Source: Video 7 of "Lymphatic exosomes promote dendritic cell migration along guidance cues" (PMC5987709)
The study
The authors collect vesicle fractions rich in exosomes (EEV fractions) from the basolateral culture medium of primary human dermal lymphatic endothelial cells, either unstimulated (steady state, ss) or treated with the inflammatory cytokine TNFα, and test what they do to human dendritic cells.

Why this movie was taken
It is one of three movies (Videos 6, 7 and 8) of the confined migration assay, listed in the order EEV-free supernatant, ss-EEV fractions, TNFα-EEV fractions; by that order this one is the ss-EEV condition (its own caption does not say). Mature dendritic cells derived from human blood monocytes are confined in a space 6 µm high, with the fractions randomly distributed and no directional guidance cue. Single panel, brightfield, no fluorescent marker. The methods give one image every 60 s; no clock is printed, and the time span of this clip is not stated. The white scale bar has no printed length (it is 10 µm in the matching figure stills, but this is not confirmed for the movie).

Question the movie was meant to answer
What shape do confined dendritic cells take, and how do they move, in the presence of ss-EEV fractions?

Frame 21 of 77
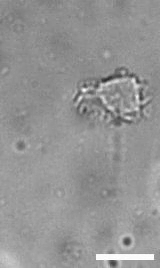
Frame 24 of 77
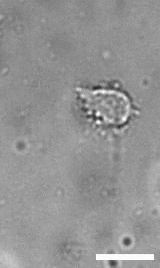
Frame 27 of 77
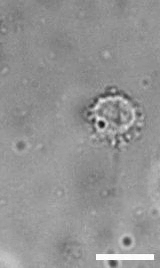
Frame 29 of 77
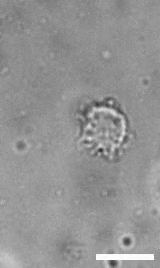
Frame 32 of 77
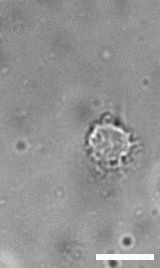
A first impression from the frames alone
Body heading stays steady while the front is repeatedly dismantled and rebuilt. The frames show the dominant protrusion moving between one flank, the front and the other flank every few images (side arm 21, point 24, near-symmetric spikes 27, ribbed front 34, both flanks 37-38, one flank 40, two horns 49, long process 53). The body still advances fairly directly, and the smooth knob-bearing rear persists. If the front set direction, headings should scatter with the fingers. Inference: the longer-lived memory of direction sits in the contractile rear, and the fingers are mostly exploratory. Rear-led or cortical-flow polarity is known for confined amoeboid cells, but this cell makes the separation unusually clear.

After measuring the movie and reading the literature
Immune cell moves straight despite flickering fringe
One squeezed dendritic cell keeps crawling roughly one way while its fringe of fingers is remade every minute or so, but the knob at its back trails each turn like a towed trailer, so this movie cannot tell whether the rear, the front or both hold the direction.

The cause of this cell's direction cannot be tested here: there is one cell per condition, no myosin or actin label and no perturbation. What follows describes what can be seen.

A dendritic cell in a 6 µm gap crosses the field with a ragged fringe of fingers on its front and flanks and a small knob behind. The first reader saw the fringe rebuilt every few frames while the cell kept its course, and proposed that the contractile rear remembers direction.

The picture is largely right in this 1 of 1 cell. Over 36 minutes the strongest fringe direction scatters by 45 degrees, the whole-fringe vector by 27 and the knob-to-body axis by 14. But heading is steady only over about five minutes; per minute it scatters by 32 degrees, partly noise. The fringe also stays within 90 degrees of the coming heading in 36 of 36 frames. It is a variable front rather than a random one.

Do fingers steer? Measured on the body, sideways fringe bias hardly predicts the next sideways move (0.24-0.30 at one minute, 0 at three), less than simulated fringe-steered cells show. Measured on the knob it reaches 0.40-0.55, within the range of noisy simulations, and in the TNFα-EEV cell it is 0.42. A path built from the fringe is as straight as the real one. Weak steering is therefore favoured, not proven, and straightness says nothing about it.

Does the rear remember? In 2 of 2 cells with a rear mark, a point towed behind the body reproduces the rear axis to about 5 degrees, and the real rear foretells the next three minutes of body heading no better than that trailer or a fixed direction. The knob lags heading by about one minute. Two weak hints of extra rear information remain in this cell, and rear-steered simulations also lag, so rear control is neither shown nor excluded.

The control cell is straight with almost no fringe; the TNFα-EEV cell is less straight overall (0.72), yet equal (0.87) in frames 18-47. No claim about conditions follows.

The paper measures protrusive shape, speed and turning in this assay and reports more turning with vesicles (Figs 5 and 6j); it does not, in what I read, compare fringe, rear and heading. The general idea is established: polarity memory involving rear myosin with variable front pseudopods, pseudopods dispensable for locomotion but involved in turning, and contractility as memory with the leading edge as sampler. This is an ordinary example of known behaviour.

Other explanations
A. The contractile rear stores direction (first reader). Needed test: rear should predict later body heading beyond a towed point. Result: not met in 2 of 2 cells, apart from the hints in (h) and (i). For: in V7 the rear beats the fringe (16 vs 27 deg for the next 3 min) and correlates with that heading (rho 0.42). Against: a constant direction does as well. A simulated rear-steered cell also lags, so rear control is not excluded. Likelihood 15%.
B. The fringe, averaged over minutes, sets direction. For: a path that follows the fringe vector each minute is as straight (0.90 vs 0.87) and within 7 deg of the true direction; fringe bias is 4-5 deg; points (e), (f), (g). Thus straightness cannot refute front steering. Against: body-based rho near 0 at 3 min; the average over the past 8 min still misses by 20 deg. Likelihood 25%.
C. Tracking error creates the main contrast. Against: stable field, two separate trackers with similar paths, overlays checked by eye. Centroid noise matters for the 1-min values. Likelihood 5% for the main contrast.
D. Hidden guidance (flow, groove). The assay has no designed cue; not testable. Likelihood up to 5%.

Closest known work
Nearest opened: PMC7877599 (van Haastert 2021, by keyword). Long-term polarity memory through rear myosin that suppresses rear pseudopods, plus short-term memory at the front; pseudopods vary within a broad front while direction persists; Dictyostelium mutants, and similar memories in neutrophils, mesenchymal stem cells and a chytrid fungus. Same: the pattern and the idea. Differs: not confined human dendritic cells; has mutants. Left as new: only an unlabelled single-cell example in a dendritic cell.
PMC5614560 (Fritz-Laylin 2017, opened by keyword): pseudopods dispensable for HL-60 locomotion but promote turning; summarises Leithner 2016 and Vargas 2016 in dendritic cells.
PMC9225946 (opened by keyword): zebrafish neutrophils; contractility and actin flows as memory, leading edge as sampler.
PMC7265309 (opened by keyword): dendritic cells retract exploratory protrusions through microtubules, Lfc and contractility.
PMC8595366 (abstract only): strongly polarised neutrophil rear refractory to new input through myosin II.
Leithner 2016: not opened; not returned by search.

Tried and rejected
Thresholded ring segmentation had gaps, replaced by a circular ring fit. Texture-mask centroid dropped for V7, because the fringe pulls it. Straightness as a front-versus-rear test rejected. Knob-own-motion prediction rejected as evidence of rear memory: a pure trailer gives the same. Lag alone rejected: rear-steered simulations also lag. First fringe simulation (1.5 px noise only) was too optimistic; repeated with 3 px noise, a second fringe measure and 1, 3 and 5 min steps. First V8 tail track jumped between arms; redone for frames 18-47 only, without an overlay check. Correlations use 26-36 autocorrelated points and many lags; p values are only a guide.

